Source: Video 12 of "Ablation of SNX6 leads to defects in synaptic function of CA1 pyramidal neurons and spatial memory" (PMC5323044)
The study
The authors use knockout mice, cultured hippocampal neurons, biochemistry and live imaging to ask what SNX6, an adaptor for the dynein-dynactin motor, does in neurons, including how the postsynaptic scaffold protein Homer1b/c is distributed in dendrites.

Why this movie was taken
It is part of a comparison between the dendritic trafficking of Homer1b/c and that of another postsynaptic scaffold protein, PSD95. Dissociated mouse hippocampal neurons (genotype not stated for this movie) were transfected with PSD95-RFP and imaged live by TIR fluorescence microscopy. There is a single greyscale panel; bright signal is PSD95-RFP. White arrowheads mark two sites chosen by the authors. The cells were then fixed so that endogenous SNX6 and Homer1b/c could be stained; that staining is not part of this movie's caption. The printed clock runs from 0 to 36 min; the caption instead gives 2 frames/s, which does not fit this clock and the 65 frames, so the frame interval is uncertain. Scale bar 1 µm.

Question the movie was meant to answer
How do PSD95-RFP puncta in dendrites behave over the time filmed?

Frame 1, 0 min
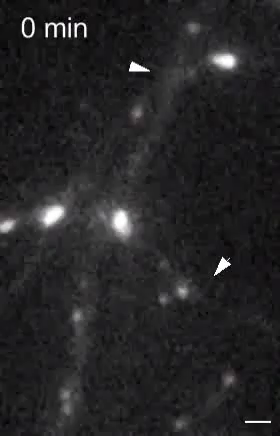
The neuron concentrates PSD95 in its dendrites as discrete clusters, most of which are probably postsynaptic densities of excitatory synapses. PSD95 is known to be a palmitoylated scaffold that lies just under the postsynaptic membrane, where its PDZ domains hold NMDA receptors and, through TARPs, AMPA receptors. It connects through GKAP and Shank to Homer, which sits deeper in the density. In other work, most PSD95 clusters stay in place for long periods while molecules exchange with a dilute pool, and a minority of small clusters move along the shaft. The experiment asks which behaviour dominates here, as a comparison for Homer1b/c, whose distribution may depend on SNX6 and dynein-dynactin.

At the start, PSD95-RFP is very unevenly distributed: a few clusters about 1 µm long hold much of the signal, smaller and dimmer ones dot the branches, and only a faint haze traces the shafts between them. The large clusters could be mature densities, closely packed neighbours or overexpression aggregates; without a presynaptic marker, synaptic identity is inferred. Dim puncta could be small synapses, transport packets, or clusters lying higher in the evanescent field. Neither arrowhead points directly at a bright cluster yet, and one frame cannot show mobility.

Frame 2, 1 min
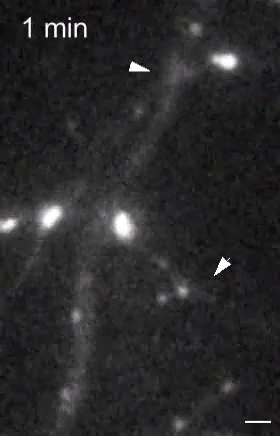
The dendrites hold their PSD95 clusters in place over this first minute. The four brightest clusters keep their order and spacing, and shift by only about 0.1 µm, roughly the size of the small displacements seen elsewhere in the field. That fits scaffold anchored in a postsynaptic density, where PSD95 is held by membrane palmitoylation and by binding to receptors and to neighbouring scaffold. Individual molecules may still be exchanging, which a steady cluster would hide.

The small puncta are less uniform. One beside the upper shaft dims without leaving its site, and one in the lower side branch moves about 0.3 µm, which could be spine motility or local drift of the membrane as easily as transport. PSD95-RFP in the shafts stands out more clearly while the big clusters also look slightly broader, so a change in focus or evanescent depth is likelier than release of scaffold into the shaft. No cluster has travelled along a dendrite.

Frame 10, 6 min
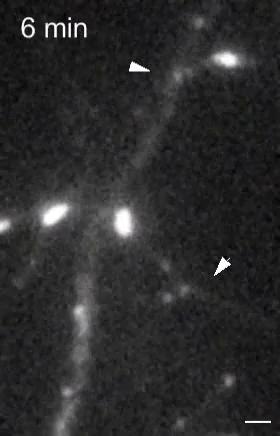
The dendrites keep their main PSD95 stores anchored for another five minutes, while a smaller, more changeable pool shows itself in the shafts. The four large clusters stay in order and move no more than about 0.2 µm. The one left of the branch point becomes longer, which could reflect reshaping or tilting of the density or its spine, or a closely packed neighbour. The main punctum in the lower shaft also holds its site.

Around it, extra puncta appear briefly: one farther down at 3 min, one beside it at 5 min, then a short streak below it at 6 min, as the shaft signal rises. These could be mobile PSD95 packets, or membrane moving within the evanescent field; the sampling is too sparse to join them into a track. The punctum beside the upper shaft brightened again at 2 min before fading, so its earlier dimming was not simple loss. Near the lower arrowhead, the brightest punctum loses about half its contrast in place by 5 min, without visible export. The upper side-branch punctum does not fade: it moves back about 0.3 µm by 5 min and is brightest then, which fits a site rocking in the evanescent field.

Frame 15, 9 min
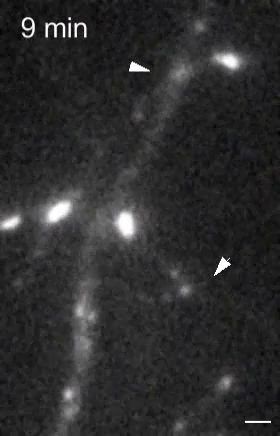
The dendrites keep their large PSD95 clusters anchored, while the small pool keeps rearranging locally without sending scaffold far. All four large clusters hold their order and shift by only about 0.1-0.3 µm. The main punctum in the lower shaft also stays put, and the streak below it is gone by 7 min. By 9 min, it has a dim companion, and the punctum farther down also looks paired. These may be packets pausing or neighbouring small densities coming into the evanescent field.

Near the upper arrowhead, PSD95 gathers into a compact spot at 7 min, then returns to a broad haze by 8-9 min, with no outgoing punctum visible. Near the lower arrowhead, one punctum steps about 0.3 µm toward its neighbours by 7 min and stays there, while another fades in place by 9 min. A brief step followed by a pause fits spine or membrane movement, or a short transport run; sampling about once a minute cannot separate them.

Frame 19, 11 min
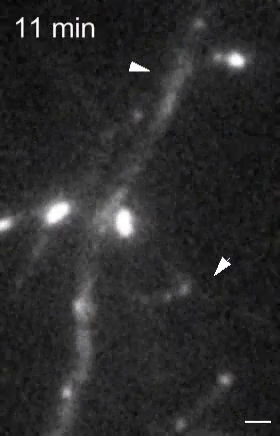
The neuron keeps its large PSD95 stores in place, but one of them now shows internal structure. Beside the upper shaft, the elongated cluster resolves by 11 min into a compact bright body and a dim satellite about 0.7 µm away, on the side facing the shaft. The scaffold may be splitting, or two adjoining densities may be separating as a spine moves or tilts; the satellite has not left. The other three large clusters shift by only about 0.1-0.2 µm.

The small pool turns over faster. By 10 min, both dim companions in the lower shaft have gone while the main puncta stay; the upper one then blurs at 11 min. This favours transient packets or out-of-plane movement over stable neighbouring densities. Near the lower arrowhead, one punctum fades without an exit track. Near the upper arrowhead, the brightest shaft haze now lies about 1.2 µm closer to the branch point, but without a discrete punctum, so transport cannot be told from membrane repositioning.

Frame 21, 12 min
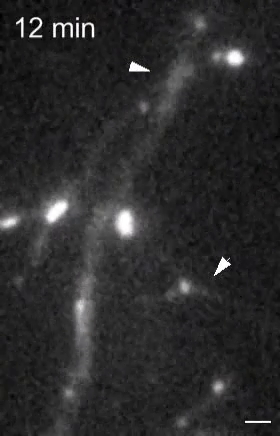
The dendrites keep their large PSD95 stores fixed while small clusters make short local moves. The four big clusters shift by about 0.2 µm or less, and the satellite beside the upper one stays attached to its site, so the separation seen at 11 min has not become export. Meanwhile, the punctum beside the upper shaft moves about 0.4 µm away from the branch point, and the brighter side-branch punctum steps a similar distance toward its neighbour. Their opposite directions rule out drift of the whole field, but spine or branch motility would explain them as well as motor-driven transport.

Near the lower arrowhead, one punctum brightens as its neighbour dims to a haze; scaffold may have coalesced, or the process may have tilted in the evanescent field. The upper shaft's brightest haze returns about 1 µm toward its arrowhead, which weakens the case for directed transport there and favours membrane repositioning.

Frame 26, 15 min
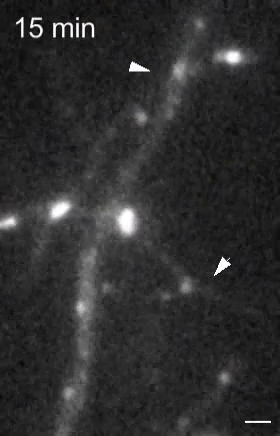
The dendrites still hold their large PSD95 stores in place, and two small clusters now reverse their earlier short moves. The side-branch punctum steps about 0.5 µm away from its neighbour by 13 min, then pauses; the one beside the upper shaft shifts about 0.4 µm back toward the branch point, more gradually. Such reversals fit spine or branch motility, though bidirectional motor transport remains possible. The four big clusters move only about 0.2 µm or less, and the upper one's satellite partly merges with its body, arguing against lasting fission.

In the shafts, extra puncta appear at 13 min just above the branch point and on both sides of the main lower-shaft punctum, then are gone by 14 min, as expected of transient packets or membrane entering the evanescent field. At 15 min a compact spot re-forms near the upper arrowhead. Near the lower arrowhead, the punctum stays put, but its neighbour is distinct again, weakening the earlier coalescence idea.

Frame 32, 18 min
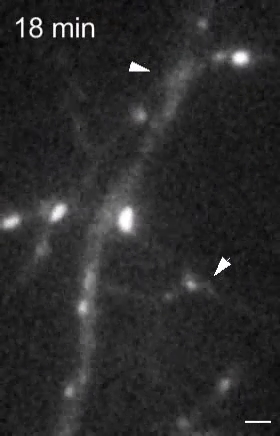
The dendrites keep their four large PSD95 clusters anchored, none moving more than about 0.3 µm, while some small clusters now look physically tied to the shaft. The cluster left of the branch point narrows and loses about a quarter of its signal by 18 min without visible export, so a fixed position does not mean a fixed amount of scaffold in view; release, bleaching or a rise out of the evanescent field could each explain that.

PSD95-RFP briefly bridges the punctum beside the upper shaft to the dendrite at 16 min, and the lowest shaft punctum has a similar link at 17 min. Both are probably spine heads or lateral protrusions that rock in and out of the evanescent field, which would explain the earlier back-and-forth steps without motors. The upper cluster's satellite is distinct again about 0.8 µm away, so its merging was not permanent.

A new punctum builds up on the thin branch below the left cluster by 17 min and persists, with no incoming track. In the lower shaft, an elongated spot at 18 min lies nearer the main punctum than the 17 min brightening did, possibly a slow packet or just a different one. The upper arrowhead's compact spot has dissolved into haze by 16 min.

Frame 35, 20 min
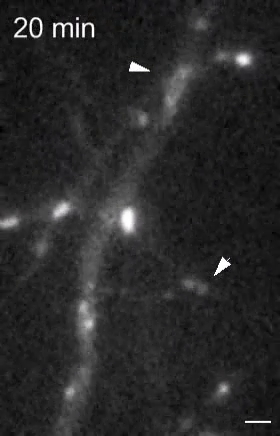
The dendrites rearrange their small PSD95 pool mainly within the lower shaft, while the four large clusters stay within about 0.1-0.2 µm of their sites. By 19 min a new punctum sits about 0.7 µm below the main lower-shaft punctum and is still there at 20 min, so it outlasts a single sample. Meanwhile the elongated spot above becomes compact at 19 min without moving closer, which weakens the idea of a slow packet heading for the main punctum. By 20 min it has largely gone, leaving a dim spot about 0.4 µm closer. Because the spot and the new punctum coexist at 19 min, one did not simply become the other. Local packet arrival, clustering at the shaft membrane or membrane entering the evanescent field could each explain the new punctum.

The upper large cluster loses about a quarter of its signal and the left one dims further, while haze in the upper shaft brightens by about half. Scaffold passing from clusters to shaft would look like this, but so would a change in evanescent depth or focus. Near the lower arrowhead, the bright punctum gives way to two dim ones about 0.5 µm apart, by redistribution or by rotation of a small process exposing adjoining densities.

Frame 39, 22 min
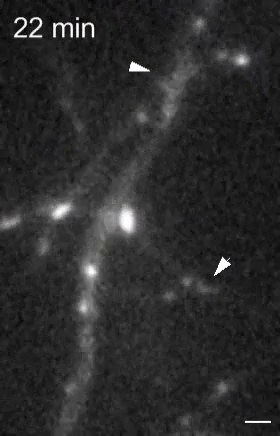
The lower shaft now gives its clearest hint of a mobile PSD95 pool, while the four large clusters stay within about 0.1 µm of their sites. The punctum that formed just below the main lower-shaft one is gone by 21 min, so it was not a stable new density. At 21 min a bright punctum appears about 3 µm farther down, beside the lowest shaft punctum; by 22 min it has gone, and another sits about 1.4 µm above the main one, which never moved.

One packet running down and then back past the main punctum would need roughly 0.05-0.09 µm/s, well within the range of microtubule motors. That is a guess: no intermediate positions are seen, and separate clusters entering the evanescent field would look the same.

Near the lower arrowhead, the two puncta separate slightly and a third brightens nearby, along what looks like a thin process at 21 min. They probably belong to that process, which favours its movement over scaffold redistribution.

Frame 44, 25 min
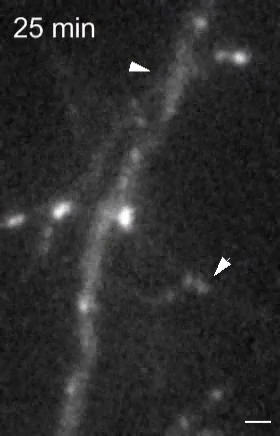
The lower shaft's transient PSD95 punctum now makes a small move and disperses, while the main punctum and all four large stores stay put. From 22 to 23 min, the extra punctum lies about 0.4-0.5 µm closer to the main one and is dimmer. By 24 min only an elongated streak remains, slightly back up the shaft, and it is gone by 25 min. If this is one packet, its net speed is below 0.01 µm/s, which does not support the 22 min guess of a fast run, though pauses and reversals could hide one. Dispersal and movement out of the evanescent field look alike, and nothing shows it joining the main punctum.

Just above the branch point, the shaft's diffuse PSD95-RFP roughly doubles by 25 min. A new punctum appears within it at 24 min and persists at 25 min, with a dimmer spot nearer the branch. More scaffold may have entered this stretch, or it may have settled closer to the coverslip. The branch-point cluster becomes shorter by 25 min, probably from tilting or reshaping. Near the lower arrowhead, PSD95 now outlines a curved thin process carrying the puncta, which strengthens the case for process movement there.

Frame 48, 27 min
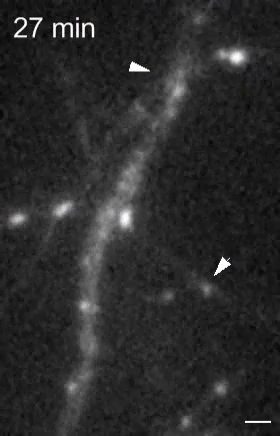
The dendrites keep all four large PSD95 clusters near their sites, while small shaft clusters form and disperse. The punctum above the branch point brightens at 26 min, then gives way by 27 min to a broad haze up to about 1 µm closer to the branch. In the lower shaft, a punctum appears about 1.3 µm below the main one at 26 min and is only a haze there by 27 min. Packets may be loosening into diffuse scaffold, or membrane may be leaving the evanescent field; neither makes a directed run. A compact spot forms below the upper arrowhead, about 0.6 µm or more nearer the branch than the earlier spots there, so it is probably a different cluster.

The branch-point and left clusters lose about a fifth of their signal, but the upper one brightens by more than half, so bleaching alone cannot explain their intensities. On the thin branch below the left cluster, the puncta have given way to a smooth line, so the site that formed at 17 min is probably not a stable density. Near the lower arrowhead, two puncta are replaced by one, and a faint, straight process now runs from it toward the branch point. This again favours process movement over scaffold redistribution.

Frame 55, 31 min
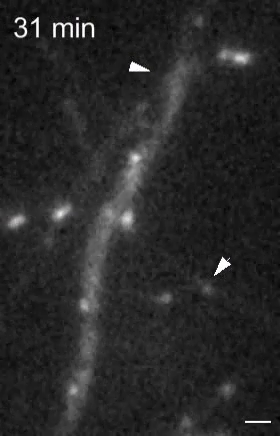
The dendrite now shows its clearest local rearrangement of PSD95 in the shaft just above the branch point, while all four large clusters stay within about 0.2 µm of their sites. A bright punctum appears there at 28 min, a dimmer one lies about 1 µm closer to the branch at 29 min, and the nearest is about 0.4 µm back up at 30 min. By 31 min the brightest lies about 1.2 µm farther up, where a dim spot already sat at 30 min. One packet reversing along microtubules would fit, but that coexisting spot makes separate clusters appearing in turn equally plausible. Either way, nothing travels far.

The upper large cluster's satellite reaches about 60% of the brightness of its dimmed body, probably because two adjoining densities tilt in the evanescent field. The branch-point cluster has lost about a quarter of its signal, with no punctum seen leaving it. The side-branch puncta fade largely in place, and the upper arrowhead's spot disperses into haze. A dim spot is again visible on the thin branch below the left cluster, so the smooth line at 27 min may have hidden a lasting site.

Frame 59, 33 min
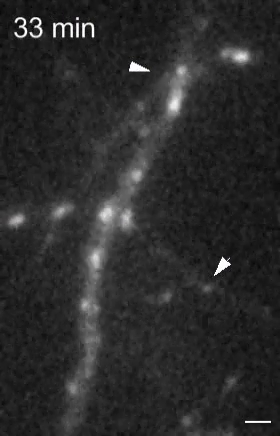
The dendrite's shaft pool of PSD95 changes from broad haze to several discrete clusters, while the four large stores stay within about 0.2 µm of their sites. By 32 min the punctum above the branch point has given way to haze. By 33 min bright clusters stand below the upper arrowhead, above the branch, at the branch point and below it. The branch-point one brightens where a dim spot already sat, with no visible arrival. The upper one lies about 0.9 µm closer to the branch than the 32 min spot, but a smaller spot also remains beyond it, so a single moving packet is not established.

Scaffold may be condensing locally, or membrane-bound clusters may be entering the evanescent field together. The left cluster dims by about a quarter meanwhile, and the branch-point cluster brightens at 32 min then falls back, so brightening is not uniform; nothing shows them exporting scaffold. The upper cluster's satellite falls back to about half the brightness of its body, supporting tilt over lasting redistribution.

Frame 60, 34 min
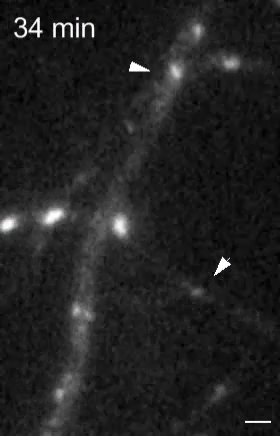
The dendrites' large PSD95 clusters remain the stable element as the view of the arbor changes abruptly. The whole arbor shifts about 0.4 µm together and returns the large clusters to within about 0.1-0.2 µm of where they began at 0 min, so this undoes a slow shared creep and is not transport; their spacing changes little. At the same step the upper-shaft haze falls by about half and the empty background also darkens, while the branch-point cluster brightens by about 40% and both left clusters more than double. Opposite changes in shaft and clusters within one sample point to a new focus or evanescent depth, so the earlier dimming of the left clusters was at least partly optical and not simple scaffold loss.

The clusters above, at and below the branch point are gone, leaving faint haze. They may have dispersed, but they vanish with that optical change, so their lifetime cannot be judged, and condensation at 33 min is less secure. The main lower punctum and its companion persist. Higher up, allowing for drift, the spot beside the upper arrowhead and another beyond it brighten where dimmer spots already sat. No directed run is needed.

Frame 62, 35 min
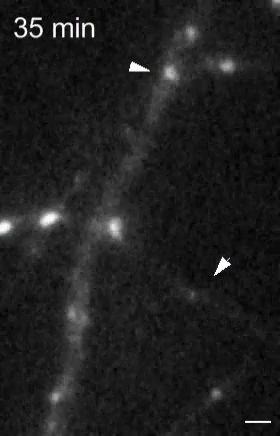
The neuron keeps nearly all its PSD95 clusters in place over this minute, and the small pool changes mostly by dimming or sharpening locally. The whole arbor drifts another 0.2 µm or so, but after allowing for that the four large clusters keep their spacing, as expected of anchored scaffold. The branch-point cluster dims slightly and shows a short extension at its lower end, which could be a tilting density or an adjoining one coming into the evanescent field.

In the shaft, the two puncta at and beyond the upper arrowhead persist without moving relative to the large clusters, so they outlast one sample and are not in a run. In the lower shaft, the main punctum and its companion both fade, the companion into haze, with no departing punctum. The lower arrowhead's punctum dims in place, whereas the side-branch punctum becomes compact. Local dispersal or small changes in membrane height would both explain this; neither needs transport.

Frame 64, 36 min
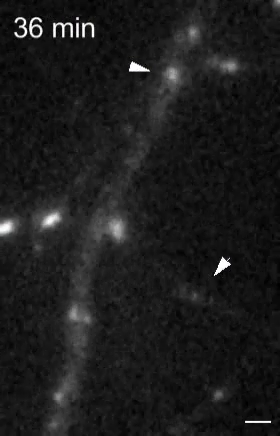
The dendrites end the recording with all four large PSD95 clusters at their original sites, as expected of scaffold anchored in postsynaptic densities. The arbor drifts about another 0.1 µm together. The branch-point cluster dims and broadens, while PSD95-RFP links it to the shaft, so it may sit on a short spine or lateral protrusion. The upper cluster's satellite still lies on its shaft side, consistent with an adjoining density.

In the lower shaft, the main punctum brightens and its companion sharpens about 0.5 µm away, where haze lay before. The 35 min fading was therefore not lasting dispersal; a site moving in the evanescent field or local reclustering would explain it. The puncta near both arrowheads stay put.

Over 36 min, this neuron keeps most PSD95 clusters stable in position but not in brightness: the branch-point cluster and its left neighbour end near 0.6 of their starting signal and the upper one near 0.4. Bleaching, evanescent depth and real loss cannot be separated here. The small pool is changeable, with no unambiguous long run. The sparse sampling could miss brief motor-driven runs, and this movie alone cannot test SNX6's role.

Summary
PSD95 is known to anchor receptors beneath the excitatory postsynaptic membrane. Here the dendrites keep most bright PSD95-RFP in four large clusters, probably postsynaptic densities, from 0 to 36 min. Their order never changes, and their spacing shifts by less than about 0.5 µm. The arbor creeps together by about 0.3-0.4 µm up to 33 min and shifts back by as much at 34 min. The upper cluster resolves into a body and satellite by 11 min, and they stay together.

Their brightness is less stable. By 33 min the left cluster has lost about two thirds of its signal, and the branch-point and upper ones nearly half, while shaft haze has risen. At 34 min this partly reverses in one sample: haze in the upper shaft halves, the left clusters more than double and the branch-point cluster partly recovers. A change in focus or evanescent depth therefore explains at least part of it.

A dimmer shaft pool is more changeable. In the lower shaft, one main punctum persists while extra puncta come and go, notably at 19-25 min. Above the branch point, puncta form, shift about 1 µm and disperse at 24-31 min. Several clusters at 33 min are mostly gone by 34 min, but that coincides with the optical change. Near the lower arrowhead, puncta probably ride on a moving thin process. Local clustering, short transport steps and membrane moving in the evanescent field could all contribute. No cluster makes an unambiguous long run.

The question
This movie answers the question partly. The large PSD95-RFP puncta are clearly near-stationary: the same four appear at 0, 11, 20, 31 and 36 min, although their brightness and shape vary. Smaller puncta are mixed: some hold their sites, others step about 0.3-0.5 µm and may return, and others appear and disappear. Motor transport is plausible, since PSD95 binds the kinesin KIF5 and its dendritic level depends on it (PMC6873588), but the best candidates for mobility, at 21-22 and 28-31 min in the shaft, lack continuous tracks. Neither arrowhead site shows directed transport; the upper one ends with a compact spot that persists from 34 to 36 min. The 65 frames hold only 37 distinct images, one per printed minute, so fast runs could be missed. The movie cannot show synaptic identity, Homer1b/c behaviour or any role for SNX6.

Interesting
1. The main lower-shaft punctum persists while a dim companion about 0.5 µm beside it returns (9, 27, 33-34 and 36 min); the punctum at 19-20 min lay elsewhere, about 0.7 µm along the shaft. This could mark a shaft synapse or a site that recaptures scaffold. I am fairly sure of the recurrence, much less of its cause. Faster imaging with a membrane marker and a presynaptic label would test it.

2. The upper cluster's satellite varies from about a third to about 60% of its body's brightness (20-21 and 31 min) without parting. They may be adjoining densities, or subdomains of one density, tilting together. I am moderately confident in the two-part structure. Three-dimensional super-resolution with Bassoon staining would distinguish these.

3. Clusters dim as the shaft brightens up to 33 min, then partly reverse at 34 min. The reversal, and the upper cluster's own rise at 25-27 min, make uniform bleaching a poor sole explanation. The branch-point cluster and its left neighbour both end near 0.6 of their starting signal, so neither stands out as losing scaffold; saturation at the start makes these losses minimum estimates. Evanescent depth is likelier than release into the shaft, and my confidence in real loss is low. Photoactivating PSD95 in one cluster, alongside a volume marker and a focus lock, would test transfer.

